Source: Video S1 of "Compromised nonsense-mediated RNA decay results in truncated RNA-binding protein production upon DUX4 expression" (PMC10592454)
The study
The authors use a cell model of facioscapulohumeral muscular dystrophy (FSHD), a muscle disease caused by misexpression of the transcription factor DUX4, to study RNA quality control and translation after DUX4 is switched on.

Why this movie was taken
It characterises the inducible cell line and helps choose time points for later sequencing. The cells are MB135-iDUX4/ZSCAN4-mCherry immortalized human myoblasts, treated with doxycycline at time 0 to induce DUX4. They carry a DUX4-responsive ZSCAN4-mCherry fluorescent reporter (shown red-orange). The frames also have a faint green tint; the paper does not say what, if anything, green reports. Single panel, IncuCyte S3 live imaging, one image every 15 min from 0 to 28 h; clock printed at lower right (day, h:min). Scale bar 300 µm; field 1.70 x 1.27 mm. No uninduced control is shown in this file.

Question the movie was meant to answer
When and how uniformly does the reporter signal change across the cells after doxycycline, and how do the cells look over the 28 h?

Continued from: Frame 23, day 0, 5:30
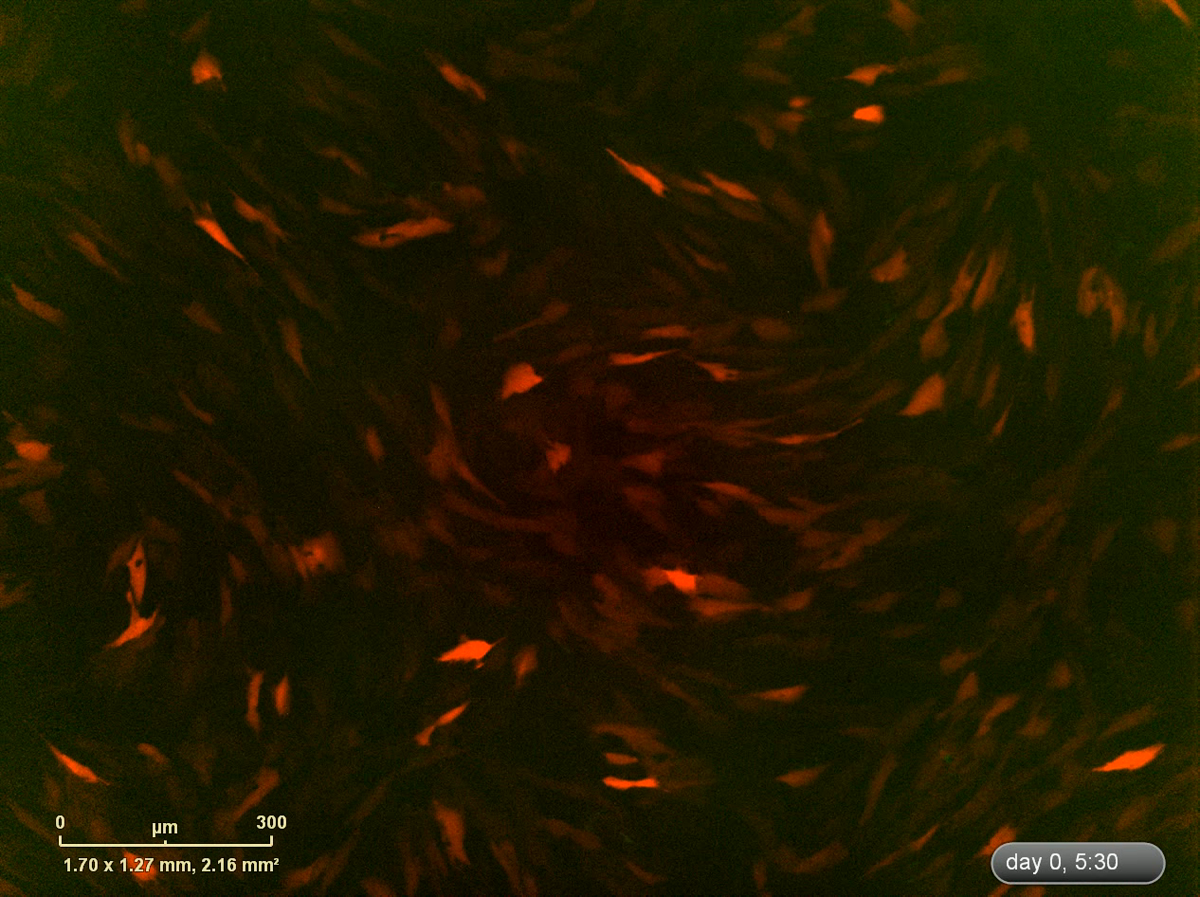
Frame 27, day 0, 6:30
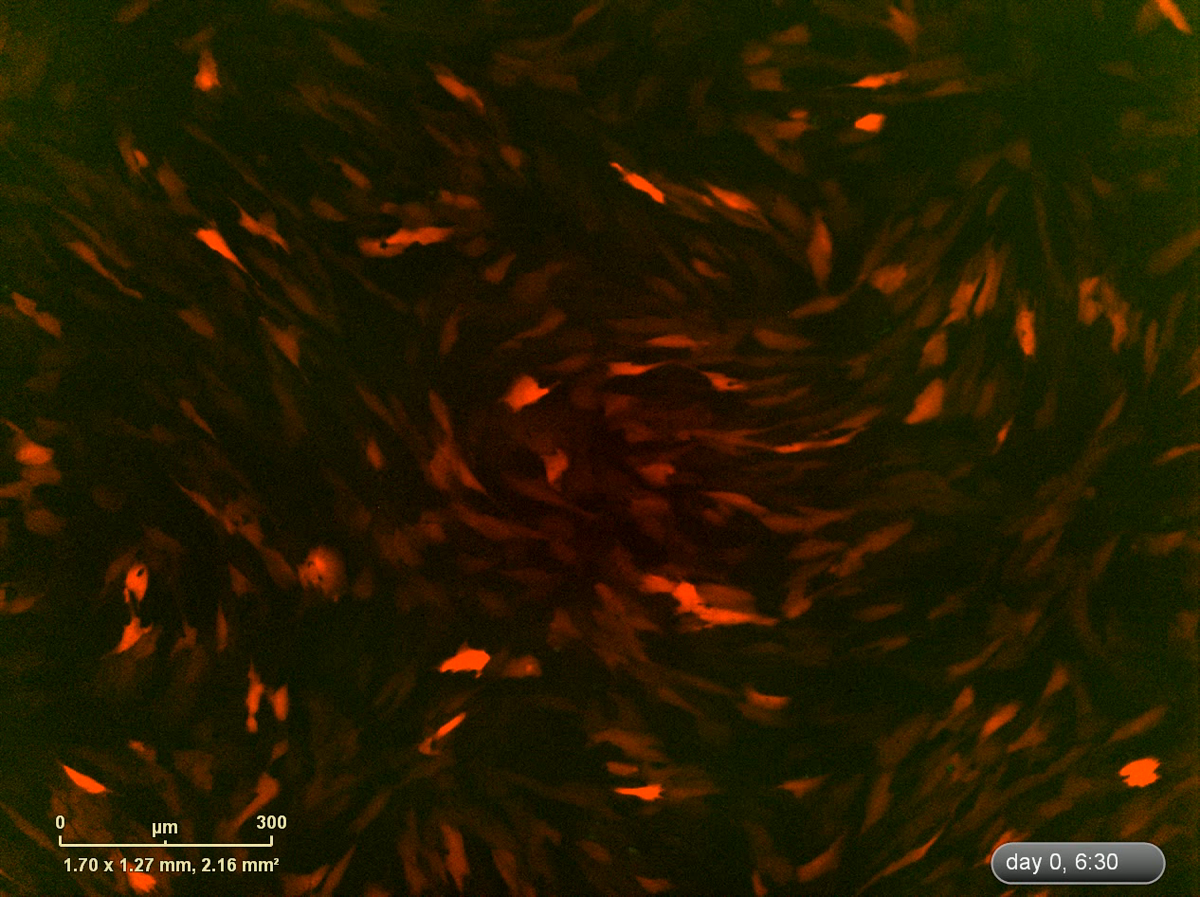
The myoblasts are now mainly building up mCherry, with few new cells switching on. Dim and moderate cells brighten gradually over the hour, making the swirls easier to trace, as expected if DUX4 keeps driving the ZSCAN4 promoter while long-lived mCherry accumulates. Output stays uneven: below the centre, a myoblast touching a very bright cell climbs toward its intensity, while many others remain dim. The brightest cells may be near display saturation, which would hide further gains.

A strongly positive myoblast near the lower right edge gives the clearest shape change. It shortens steadily from a spindle into a compact, lobed body, probably by losing adhesion at its ends while actomyosin contracts. This could be early DUX4 stress, but ordinary retraction or preparation for division remains possible. A broad cell left of the centre shows dark spots, perhaps vacuoles, though similar spots were already present at 5:30. Other intense cells stay elongated and the layer remains intact, so there is no population-wide toxicity yet.

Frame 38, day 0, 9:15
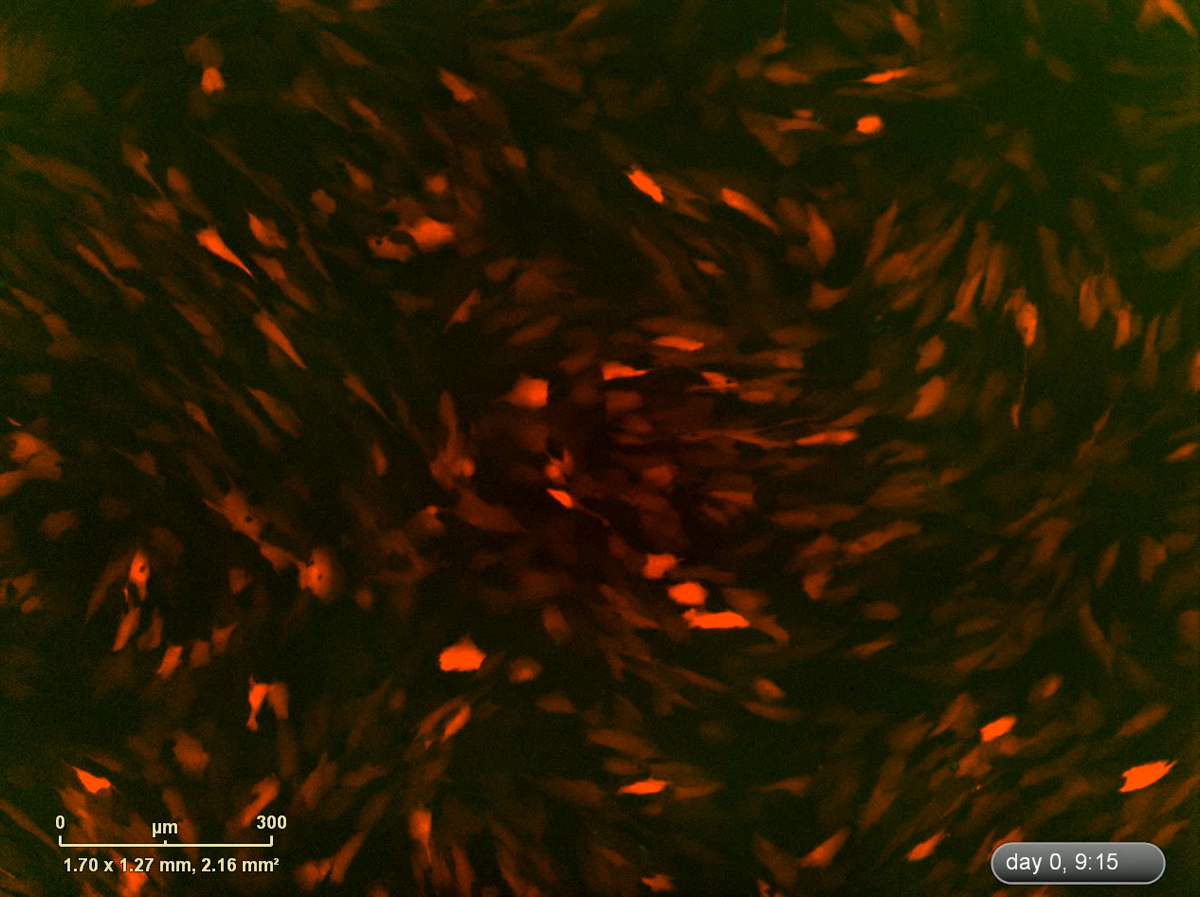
The myoblasts now respond mainly by changing shape, while mCherry rises only modestly. Many spindles shorten into stubbier, oval bodies, especially around the centre, although the swirls persist and most cells stay in place. Below the centre, a bright cluster that looked continuous at 6:30 pulls apart stepwise into three compact cells. Near the centre, a moderately bright cell trailing a long, thin tail shrinks into a small, intense body, most abruptly between 8:45 and 9:15. Its sudden brightening probably reflects mCherry concentrated in a thicker, smaller cell more than a burst of promoter activity.

Such retraction suggests that end adhesions are weakening while actomyosin pulls the body inward. Early DUX4 stress is plausible, but without an uninduced control, crowding or ordinary motility remain possible. The compact cell near the lower right edge re-elongates from about 7:30 without dividing, which argues against my suggestions of early toxicity or preparation for division there. No widespread cell loss is visible.

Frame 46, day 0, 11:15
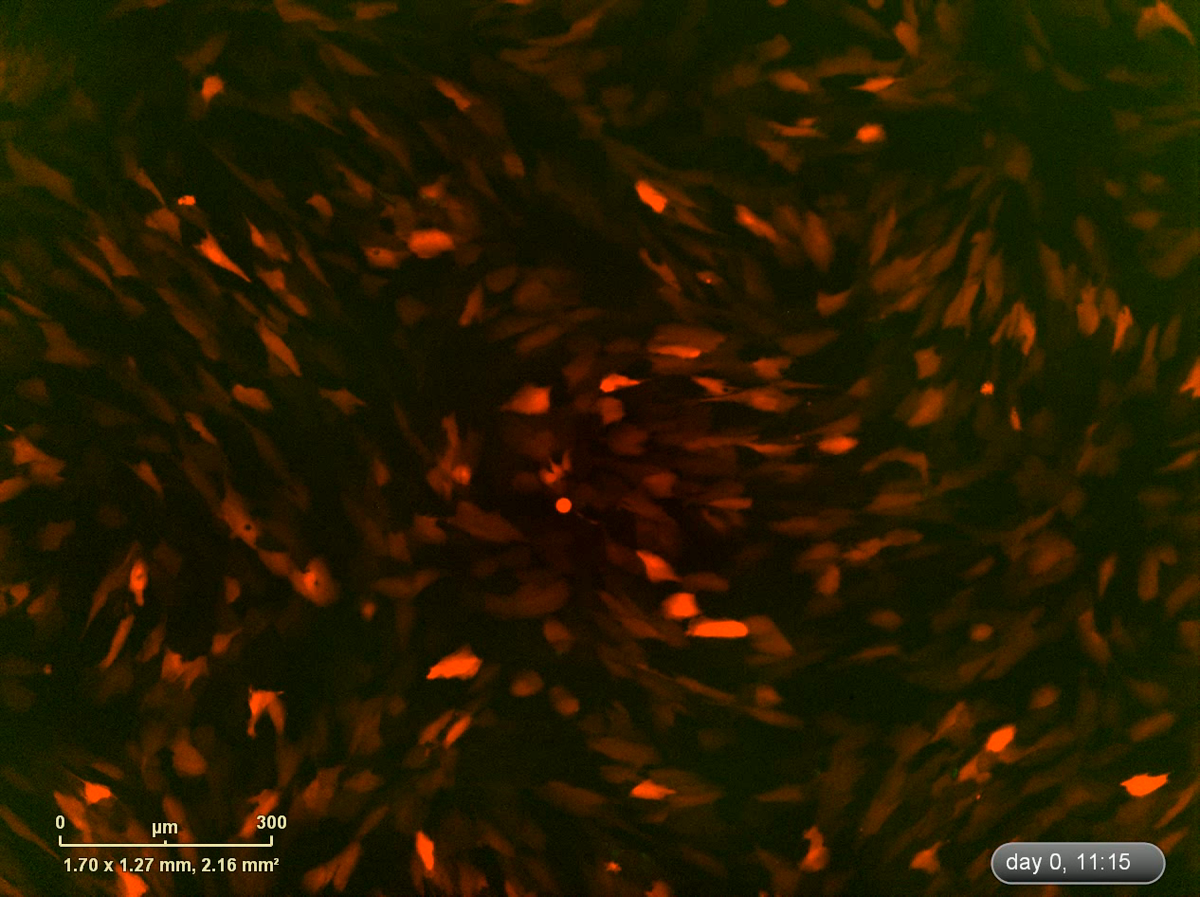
A few myoblasts are now going from retraction to rounding or collapse, the first sign in this movie of probable cell death, while most of the layer stays attached. The central cell that lost its tail becomes a smooth sphere by about 10:00 and is still round at 11:15, leaving a thin strand behind. It has lost most of its adhesion. A division would usually have finished by now, so early death or detachment is more likely, though mitotic arrest remains possible. To its left, a small angular cell crumples into an irregular, lobed body at 10:15 and is gone by 10:30, which suggests blebbing and detachment. Small, bright, compact bodies also appear in the upper left and the right of the layer.

This strengthens the case for DUX4 toxicity, but without an uninduced control sporadic death cannot be excluded. Bright neighbours stay attached, so mCherry level alone does not predict which cells fail. Reporter signal across the population changes little, perhaps because synthesis is slowing.

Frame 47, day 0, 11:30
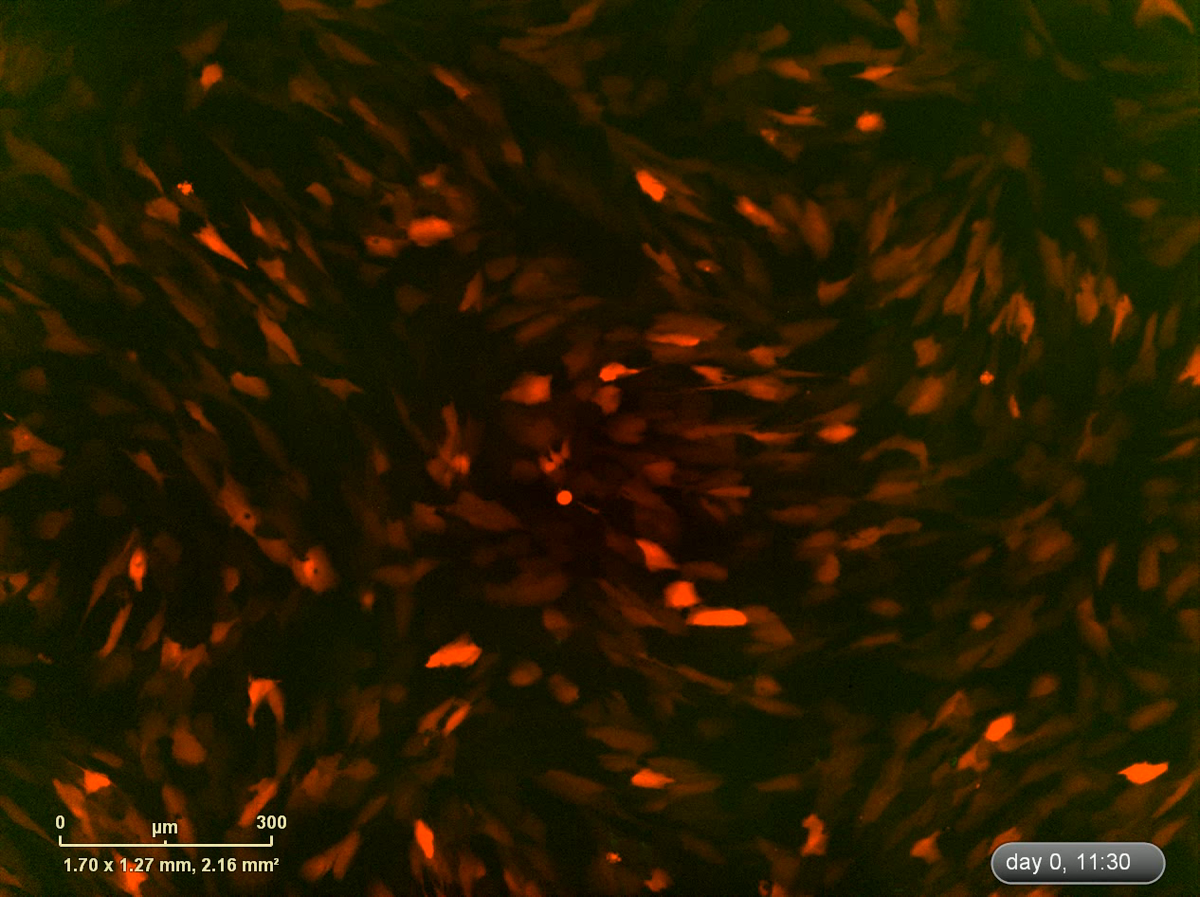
Cell failure remains confined to scattered single myoblasts over these 15 minutes, while the layer as a whole holds. The central sphere stays smooth, round and bright, so its membrane is probably still intact enough to retain mCherry. It neither respreads nor divides, which weakens ordinary mitosis a little further and leaves early death, detachment or mitotic arrest. The thin strand beside it persists, probably as a retraction fibre or a remnant of its lost tail.

The small compact body in the upper left changes from a short, blocky form to a knobbly one, and the one on the right also loses its smooth outline. This fits blebbing, in which the contractile cortex pushes out membrane bulges, as in apoptosis, though the detail is too coarse to identify the death pathway.

Most other myoblasts, including the intense cluster below the centre, remain attached with little change in mCherry. The whole layer shifts together, which is more likely registration than migration.

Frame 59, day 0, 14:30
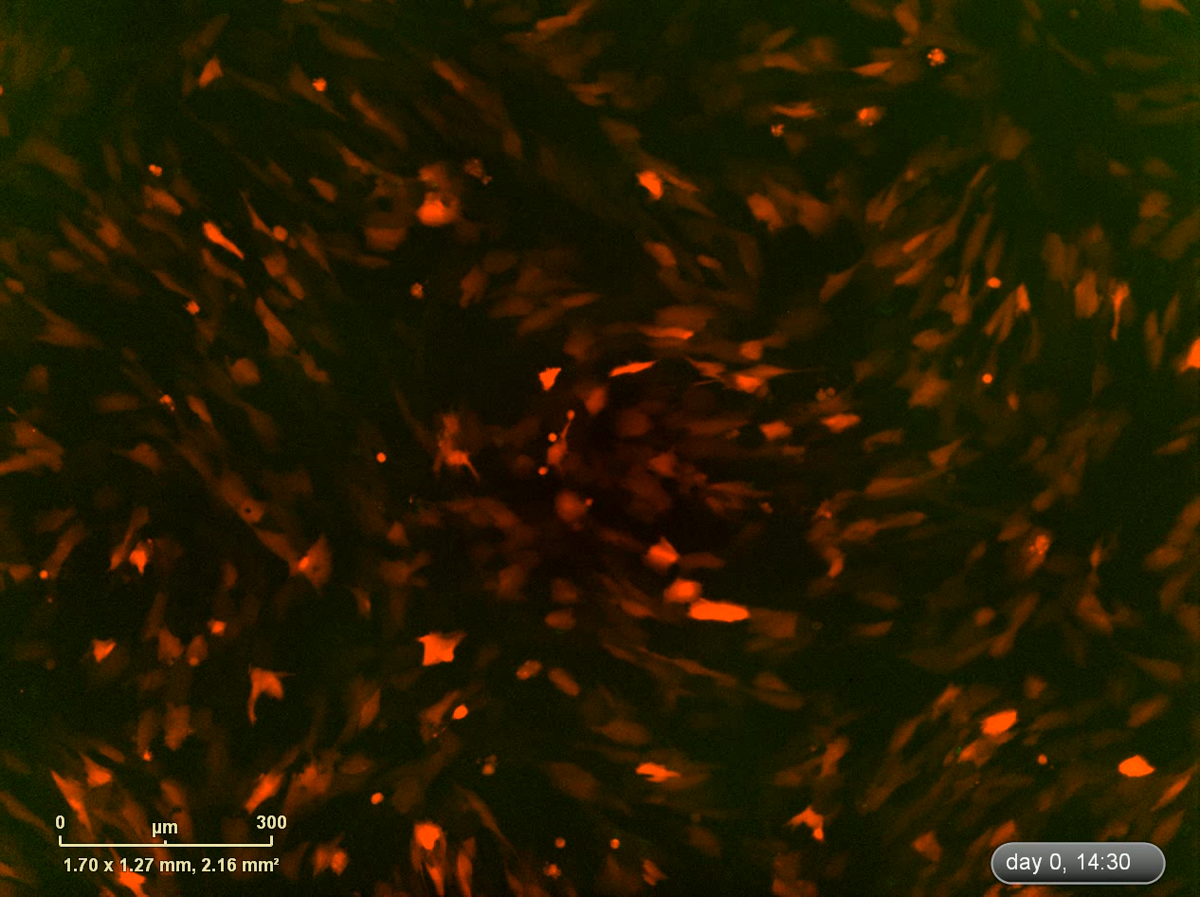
DUX4-expressing myoblasts are now dying in greater numbers, still one by one within a mostly attached layer: small bright bodies have nearly doubled since 11:30, while the spread layer has lost about a tenth of its area, with gaps widening left of centre. The knobbly cell in the upper left becomes a sphere by 13:00 and is gone at 13:15; beside it, a spindle still attached at 12:15 is a grainy, compact body 15 min later. Just above the former sphere, a dim, broad cell lying against an irregular one shrinks at 13:00 and is a string of bright beads by 14:00, which then separate; the irregular cell stays attached. This resembles apoptosis, with the cortex and caspase-cleaved cytoskeleton parcelling the cell into mCherry-filled bodies, though no death marker confirms it. The rise about 10 h after reporter onset fits delayed DUX4 toxicity; in MB135-iDUX4 myoblasts, caspase-3/7 signal rises significantly after 15 h of induction (PMC10655719).

I was wrong to favour death for the central sphere: it becomes oval at 12:00, then respreads into a dim, attached cell by 12:30. Delayed mitosis or reversible detachment is possible; two daughters are not clear. Its dimming on flattening supports thickness affecting brightness. The intense cluster below survives, so reporter level still does not predict death.

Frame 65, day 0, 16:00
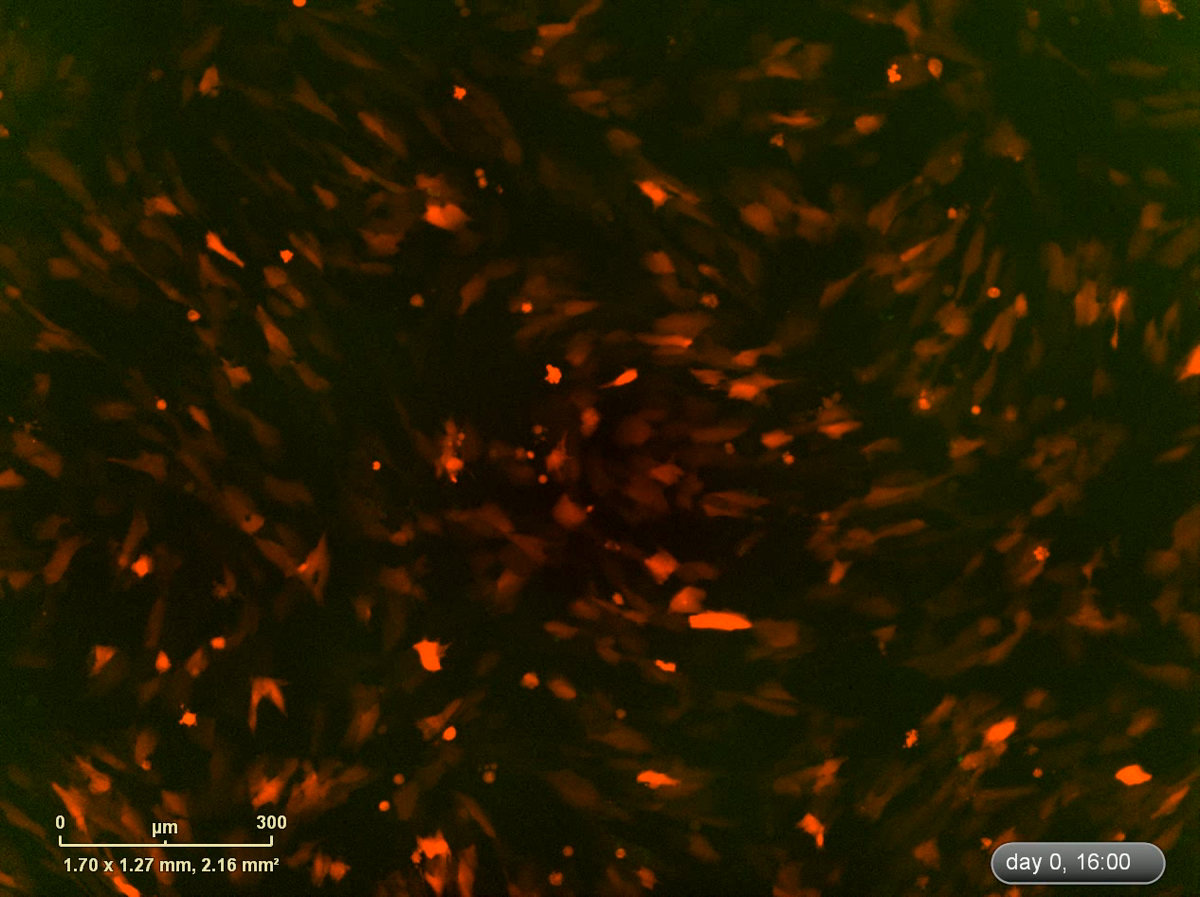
DUX4-expressing myoblasts continue to die one at a time, and one below the intense cluster shows how fast the final collapse can be. This cell is a dim, elongated spindle through 15:30, a bright, wavy strand at 15:45 and a small, compact body by 16:00. Promoter activity could hardly brighten it so quickly, so shrinkage has probably concentrated the mCherry it already held. Some of the bright, compact bodies may therefore be formerly dim cells, and high brightness late in the movie should not be read simply as strong DUX4 output.

Near the centre, an angular bright myoblast contracts stepwise into a knobbly body, while its elongated neighbour shortens into a teardrop. Actomyosin contraction and loss of adhesion probably drive both, with blebbing likely in the first. More small spheres and grainy clusters are scattered through the layer, yet most myoblasts stay attached, including the intense cluster. Commitment to death thus remains unsynchronised, unlike reporter onset, perhaps because cells differ in DUX4 dose or stress tolerance.

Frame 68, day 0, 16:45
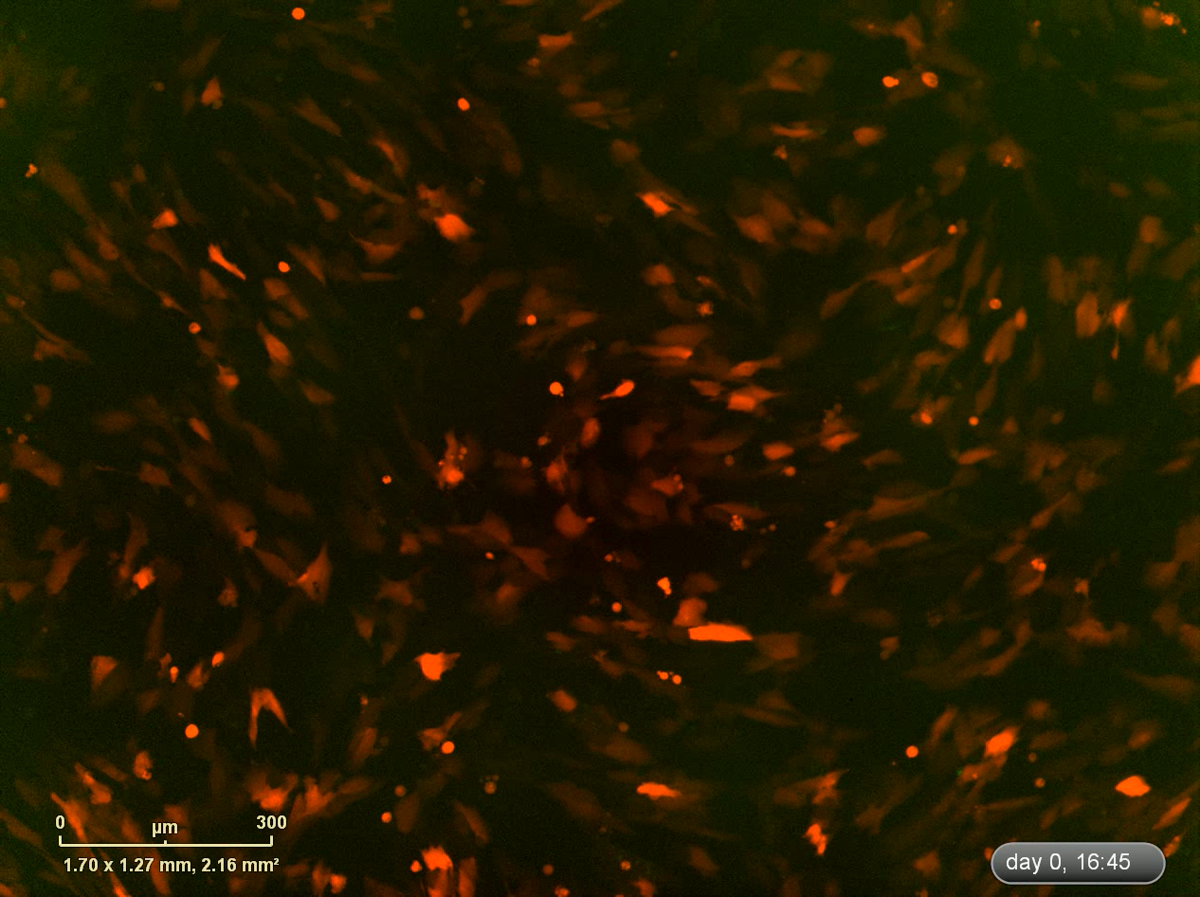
DUX4-expressing myoblasts are now passing through a recognisable death sequence: contraction, blebbing, then either fragmentation or a smooth sphere. The knobbly cell near the centre becomes a bright sphere by 16:30, and several knobbly bodies elsewhere do the same. Their blebs have probably retracted or been absorbed as cortical contraction stopped. Retained mCherry argues against gross membrane rupture, and the preceding blebbing makes death likelier than for the earlier sphere that respread.

Other cells break up. The compact body below the intense cell splits into two round pieces by 16:30. A dim spindle to the upper right of that cell shortens by 16:30 and is a grainy cluster at 16:45, so weak reporter signal does not mark safety. Lower left of it, a rounded cell vanishes after 16:30, probably detaching.

The angular myoblast just above the intense cell, probably part of the surviving cluster, collapses into a knobbly body by 16:30, so that cluster is no longer fully spared. The intense cell itself and most of the layer remain attached.

